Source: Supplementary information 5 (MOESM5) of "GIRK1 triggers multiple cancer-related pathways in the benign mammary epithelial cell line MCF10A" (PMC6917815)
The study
The authors made human mammary epithelial lines, benign MCF10A and malignant MCF7, that stably overexpress GIRK1, and compared them with wild-type and eGFP-only control lines for gene expression, membrane potential, motility, wound healing, adhesion and growth.

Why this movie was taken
It is a representative scratch assay. A near-confluent monolayer in a 24-well plate was scratched with a 200 µl pipette tip, rinsed, and filmed by time lapse. The file has no line label; file order suggests MCF10A overexpressing GIRK1, but another line is possible. MCF10A lines were imaged every 20 min for 24 h, MCF7 lines every 30 min for 36 h. Single panel, greyscale, with a colour overlay that probably comes from the authors' ImageJ macro: yellow appears to mark area counted as cell layer, red small separate objects, and uncoloured grey the cell-free gap. The paper does not explain the colours. The scratch was about 1 mm wide; no scale bar or clock.

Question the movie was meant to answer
Does the width of the scratch change over time, how fast, and how do its edges move?

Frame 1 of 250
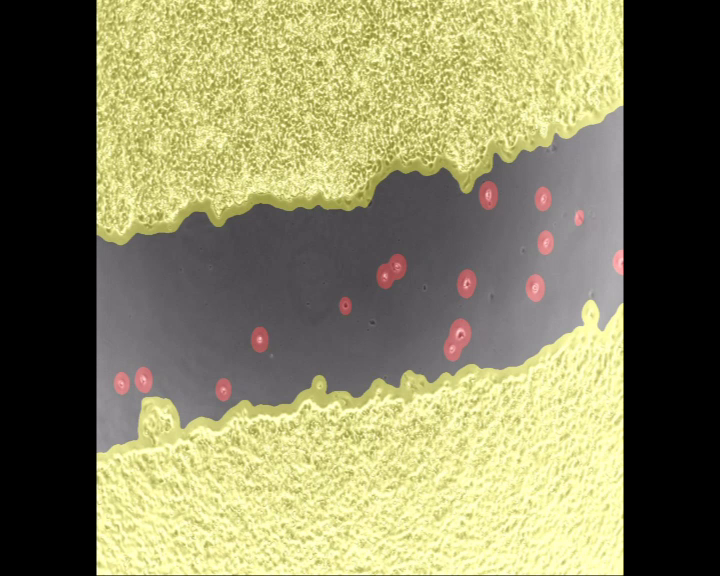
A sheet of human mammary epithelial cells has just been cut in two, and both halves still sit where the pipette tip left them. In such sheets, cells are held together by cadherin junctions and to the plate by integrins. In other scratched epithelia, lost neighbour contact and injury signals lead edge cells to polarise, extend Rac-driven lamellipodia and pull on their followers; division can also add cells, but more slowly. GIRK1 is a subunit of G-protein-gated potassium channels, so its overexpression could alter membrane potential, and with it calcium entry, cell volume or adhesion. The assay tests whether this changes closure, although one unlabelled movie cannot show a GIRK1 effect.

Here the cells on both sides are packed nearly confluent, and a continuous gap separates them. Its borders are jagged, with small teeth, a step and a bulging clump on one margin, which fits mechanical tearing better than organised migration; no broad lamellipodia are resolved. About fifteen small, separate objects lie in the gap, probably cells or fragments that survived the rinse, and they could later attach, die or be absorbed by the sheet. The analysis outline runs slightly beyond the textured cell border, so the true gap is somewhat wider than marked.

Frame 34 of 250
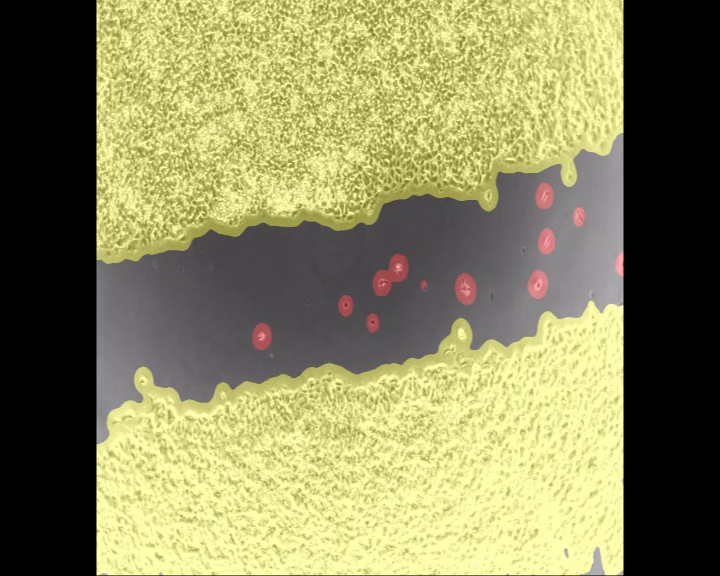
Both halves of the sheet are now migrating into the gap, and it has narrowed by nearly a quarter. The two margins contribute similar amounts and advance without a pause; closure is even quickest just after wounding, partly because stranded cells are taken into the outline. Cells a few rows behind each front move toward the gap at roughly a third to more than half of the front's speed, while cells far behind hardly move, so this is cell movement and not just a shifting outline. Such a gradient should stretch the rows near the edge, and outlines there, clearest behind the upper margin's step, look larger and more distinct, so the cells are probably spreading and thinning. That fits lamellipodial traction passed back through junctions better than growth by division, although neither lamellipodia nor divisions can be resolved. The fine teeth have smoothed and the clump on the lower margin has flattened, but the step persists, as expected if neighbours move forward together rather than as separate leader-led fingers.

Several objects near the margins have been reached by the sheet while barely moving themselves. In mid-gap, some rounded objects have become elongated and ridged, so they are probably surviving cells that have attached. The small dark ones stay unchanged and are probably debris. Grey patches deep in the lower sheet flicker, so they are counting errors rather than holes.

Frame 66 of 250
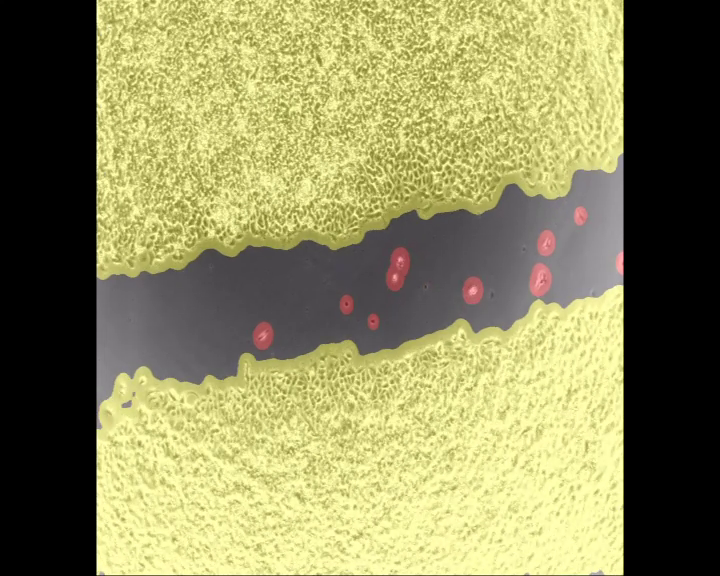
The sheet keeps closing the wound at nearly its initial pace. The gap is now roughly three-fifths of its starting width, and both margins have again contributed. Lack of slowing suggests that the edge cells still have room and traction. Larger, clearer outlines now extend several rows behind both fronts, which supports spreading and pulling passed back through junctions; added cells from division remain possible.

The upper margin's central step, which I said persisted, has now relaxed into a slope. On the lower margin, a new tooth with an elongated cell at its tip has persisted and advanced. It may be a short-lived leader, so migration is not purely an even front.

The upper sheet has absorbed a nearby isolated cell. In mid-gap, two others have come together, and a larger one shifted slightly, stretched, then rounded up, so these are probably living, motile cells. Rounding could precede mitosis, but no division is visible. The small dark objects stay put, as debris would.

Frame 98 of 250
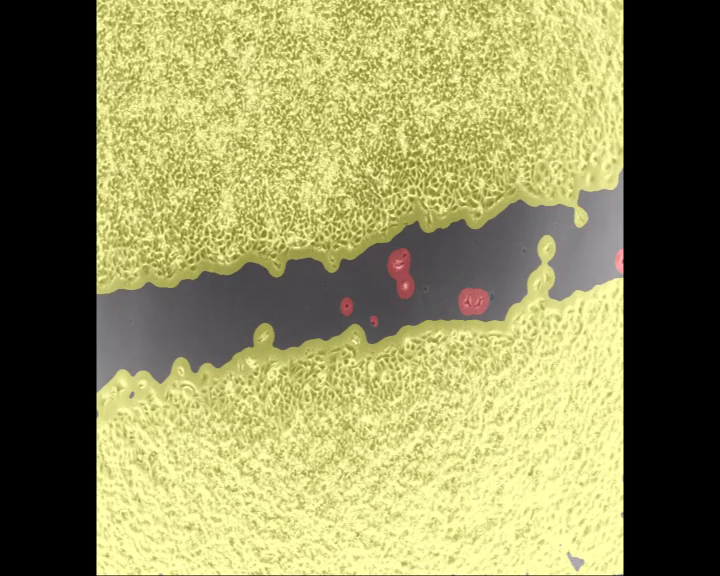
The sheet is still closing the wound, only slightly more slowly: a little over two-fifths of the original width is left, whereas the earlier pace would have left just under two-fifths. The upper half now advances further than the lower along the edge, so their contributions are no longer clearly equal. Room remains, so crowding is an unlikely cause; uneven traction or local shape is possible. Movement toward the gap also reaches deeper than at first: cells many rows back, which barely moved in the opening hours, now drift forward too. In wounded MCF10A sheets the zone of moving followers likewise widens with time, to about 500 µm [PMC12884785], so the pull of the edge is probably being passed back through junctions.

The lower margin's tooth rounded at its tip and was then levelled as neighbours caught up, supporting a short-lived leader. The upper margin has meanwhile grown two small pointed teeth, probably new edge cells pulling ahead.

In mid-gap, the large cell that had rounded widened into two mirror-like halves, which fits division, though nuclei are not visible. The neighbouring pair stayed together while shifting and changing shape, so they are probably alive and adherent. The counted layer now includes three separate cells that barely moved; its outline is padded, so true junctions with the sheet are unproven.

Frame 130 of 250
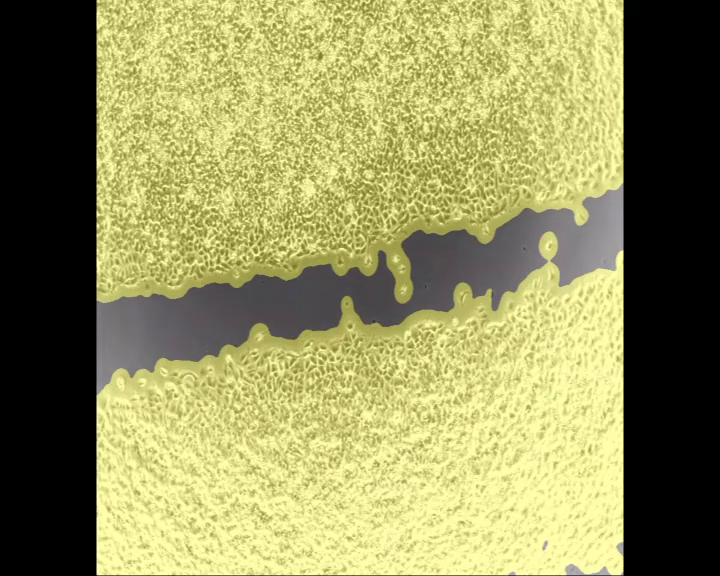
The sheet keeps closing the wound, and its pace has eased a little further: just under a third of the original width is left, so the slowdown was not a brief fluctuation. The two halves again contribute about equally on average, so the upper half's lead was temporary, but unevenly along their length. The lower front gained most where it took in isolated cells, toward the end with less gap, and hardly advanced at the opposite, wider end. Probably migration is limited by local traction or by drag from followers, since free surface remains; force is not measured.

The large mirror-halved cell in mid-gap separated into two adjoining cells, strengthening the case for division. The lower front's outline reached them; one stays rounded while the other loses its distinct form, probably by spreading or joining the sheet.

Of the upper margin's two pointed teeth, one was levelled and the other broadened into two cell-sized lobes, through division or a neighbour moving up beside it. In the mid-gap pair, the upper member widened and then resolved into two rounded bodies just as the upper front's outline reached it, so it too probably divided, or an edge cell crawled out beside it; the lower member hardly moved. Contact with the sheet flickers for another isolated cell, so junctions remain unproven.

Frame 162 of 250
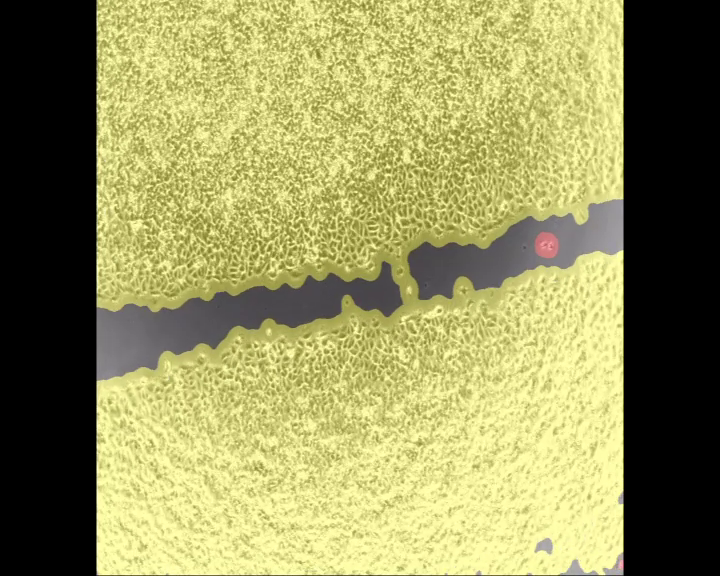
The two halves of the sheet are still crawling toward each other, but at the slowest pace so far, leaving a little over a fifth of the original gap. The margins contribute unevenly along the wound: the lower goes slightly further in the centre, while at the widest end it has almost stopped and the upper does nearly all the closing. Several protrusions have been levelled as neighbours caught up, fitting collective advance with only brief leaders.

The isolated cell near the lower margin rounded up and then, within one or two captures, became two ridged bodies side by side, probably daughters of a division, though no nuclei are resolved. Its apparent contact with the sheet was lost even as the front came closer, so that link was probably only outline padding, or was released as the cell rounded for mitosis.

The mid-gap chain, whose lowest cell is nearly stationary, now spans the wound because the lower front has come up to it. The counted outline is continuous there, but a first touch came and went, so a junction is unproven. Small dark objects stay put while the lower front overtakes some of them, as expected of debris. One of them forms the tip of a narrow tooth on the lower margin: it was counted with the sheet, dropped and counted again without moving, so this tooth is outline padding around a speck, not a leader cell.

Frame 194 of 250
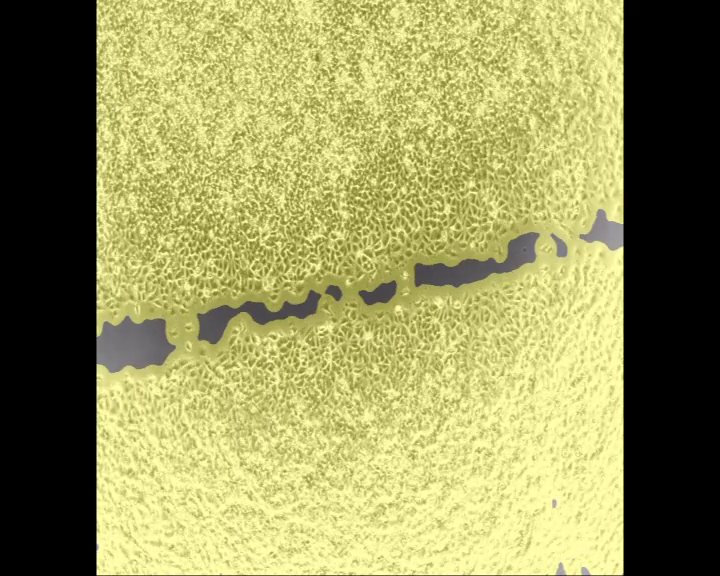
The two halves of the sheet are now meeting or nearly meeting at several points, so the wound is breaking up from one channel into separate pockets. Only about a twelfth of the original counted width remains. Closure looks faster than before, partly because the outline's padding fuses when the fronts come close; yet textured cell borders in open stretches also converged, with the upper front often moving further. At the widest end the lower front still hardly moves, which helps explain why that end lags.

The first new link grew where the lower margin's narrow tooth stood. The dark speck at its tip stayed still while edge cells crawled up and overtook it, broadening the tooth into a true bulge of cells whose outline then touched the upper front's. Ordinary advance of neighbours therefore made this link, not a single leader. A later link, toward the still-widest end, contains distinct rounded cell bodies from both margins. The probable daughter pair stayed in place while the lower front, then the upper, reached it, so these cells act as stepping stones.

Smooth strips still separate textured cell borders at some links, so new cadherin junctions are unproven. Pockets remain irregular, favouring continued crawling; in other epithelia an actin purse-string can help seal small gaps, but none is resolved here.

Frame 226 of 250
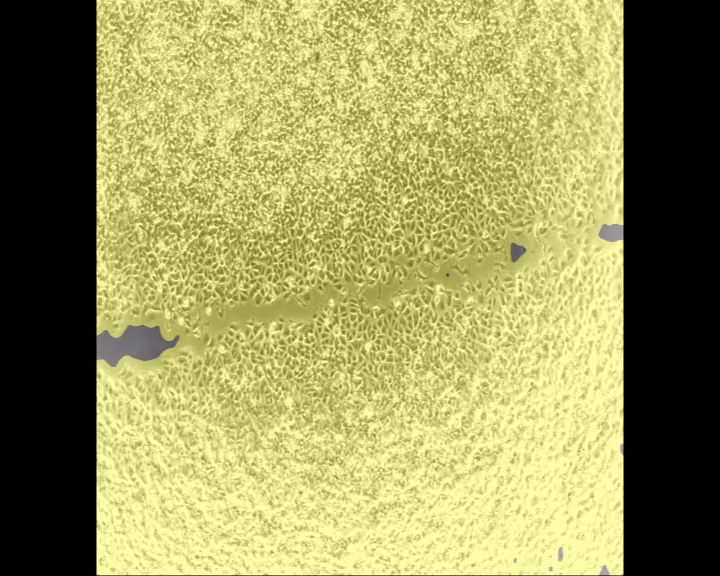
The two halves of the sheet have drawn close along most of the wound, but they have not fully sealed it. Counted open area is down to a few percent of the original: the central pockets split, shrank and vanished in turn, leaving mainly the stretches at the two ends and one small pocket near the end that had less gap. A smooth, narrow strip still separates the textured cell borders through much of the centre, so its disappearance from the count is largely outline fusion. The strip could be bare plate or very thin lamellipodia, which this contrast cannot distinguish.

The textured borders have nevertheless converged, so migration is real and shows no clear stop. Fine outlines cross the strip in places, probably the first true contacts. A separate pair that bridged the wound loses its distinct form as the fronts close around it, probably by spreading into the sheet. The pockets' late rounding partly reflects the padding, so it does not demonstrate a purse-string.

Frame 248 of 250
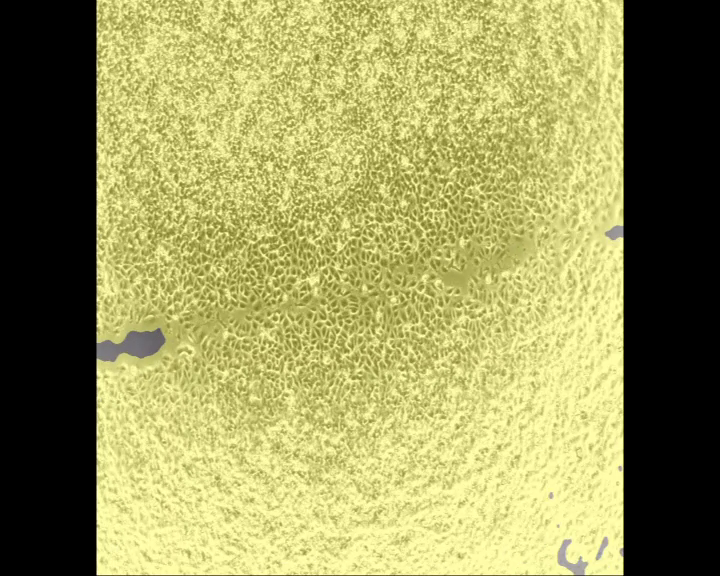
The two halves of the sheet are now truly joining along much of the wound's centre. Textured cell borders converged from both sides until cell bodies filled most of the smooth strip, leaving only a thin, broken seam. The fronts kept moving until they met and show no recoil, so cells probably recognise each other and form junctions, as epithelial cells do elsewhere through cadherins. Similar outlines across the seam support this, but junction proteins are unlabelled.

Closure remains uneven. Smooth patches persist toward the end that had less gap, including where the small counted pocket vanished, so that disappearance was mainly outline fusion. The larger end pocket lost its tapering tail and shrank by about a third, then stayed almost the same size over the last few captures. It remains irregular and is not being drawn shut, which argues against an effective purse-string there. Beside it, a cell or small group forms curved ridges, perhaps while spreading.

The wound is thus nearly closed by two-sided collective migration, with division probably adding a few cells. Any GIRK1 effect needs the control lines.

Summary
An epithelial sheet closes a scratch by collective migration: in other epithelia, including MCF10A, edge cells extend lamellipodia and draw followers along through cadherin junctions [PMC12884785]. Here both cut margins advanced without a visible pause. The gap fell to about three-fifths by frame 66 and a little over two-fifths by frame 98. It then narrowed progressively more slowly, to just under a third by frame 130 and a little over a fifth by frame 162. By frame 194 only about a twelfth was still counted open, as near-contacts split it into pockets. By frame 248 cell bodies from both sides had joined along much of the centre, leaving small end gaps.

The movie has no clock, but each image is held for three or four frames, so the 250 frames hold 70 separate captures. At 20 min each (MCF10A) they span 23 h, and frames 66, 98, 130, 162, 194 and 248 fall at about 6, 9, 12, 15, 18 and 23 h; at 30 min each (MCF7), multiply by 1.5.

Brief leader cells were levelled by neighbours, while rows behind the fronts moved toward the gap, first a few and later many. Isolated survivors probably divided and helped bridge the gap. Lamellipodia and junctions were not resolved.

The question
The movie answers this partly. Width clearly decreases, and both edges advance, by similar amounts on average but unevenly in time and place: the upper leads between frames 66 and 98, and the lower nearly stalls at the widest end after frame 98. Transient teeth are levelled as neighbours catch up. If the scratch was 1 mm and captures were 20 min apart, the gap narrowed at roughly 70 µm/h until frame 66, then about 50, 40 and 30 µm/h over the next three 3-hour stretches, to frame 162; each edge moved about half as fast. With 30 min captures, rates are one-third lower.

Late speed is unreliable because the counted outline is padded and fuses across smooth strips; frame 248 better shows true joining. Another unlabelled scratch from this paper, also 70 captures long, closed at about half this initial fractional rate and still had about a quarter of its gap at the end. Scratches therefore differ, but without labels the difference cannot be assigned to GIRK1. In MCF-7 cells, full-length GIRK1 was reported to speed closure [PMC4983040].

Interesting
1. Closure slowed steadily to less than half its starting rate by frame 162, although free surface remained. The other scratch also slowed while wide open, so this is not peculiar to this wound. Follower drag, weaker traction or changing medium could limit migration. I am fairly sure of the slowdown but not its cause. Cell tracking, traction-force microscopy and a medium change could separate these explanations.

2. Isolated cells in the gap probably divided (around frames 66 to 151), and near-stationary cells became bridges between fronts. They may be stepping stones that speed local closure, but one apparent bridge tip was an immobile speck of debris, so each needs checking. Division is likely and contact-driven acceleration is a guess. Nuclear and E-cadherin labels would test both, as would comparing scratches with and without added isolated cells.

3. Motion toward the gap fades with depth behind each front, and the moving zone widens over time, as reported for MCF10A wounds [PMC12884785]. Such a gradient should stretch cells near the edge. Outlines there look larger and clearer, but counting them did not confirm enlargement, because crowded cells deeper in are not individually resolved. I am fairly sure of the gradient and unsure of enlargement. Nuclear density, cell-height imaging and EdU could separate spreading from proliferation; GIRK blockade or knockdown, with control lines, would test channel involvement.

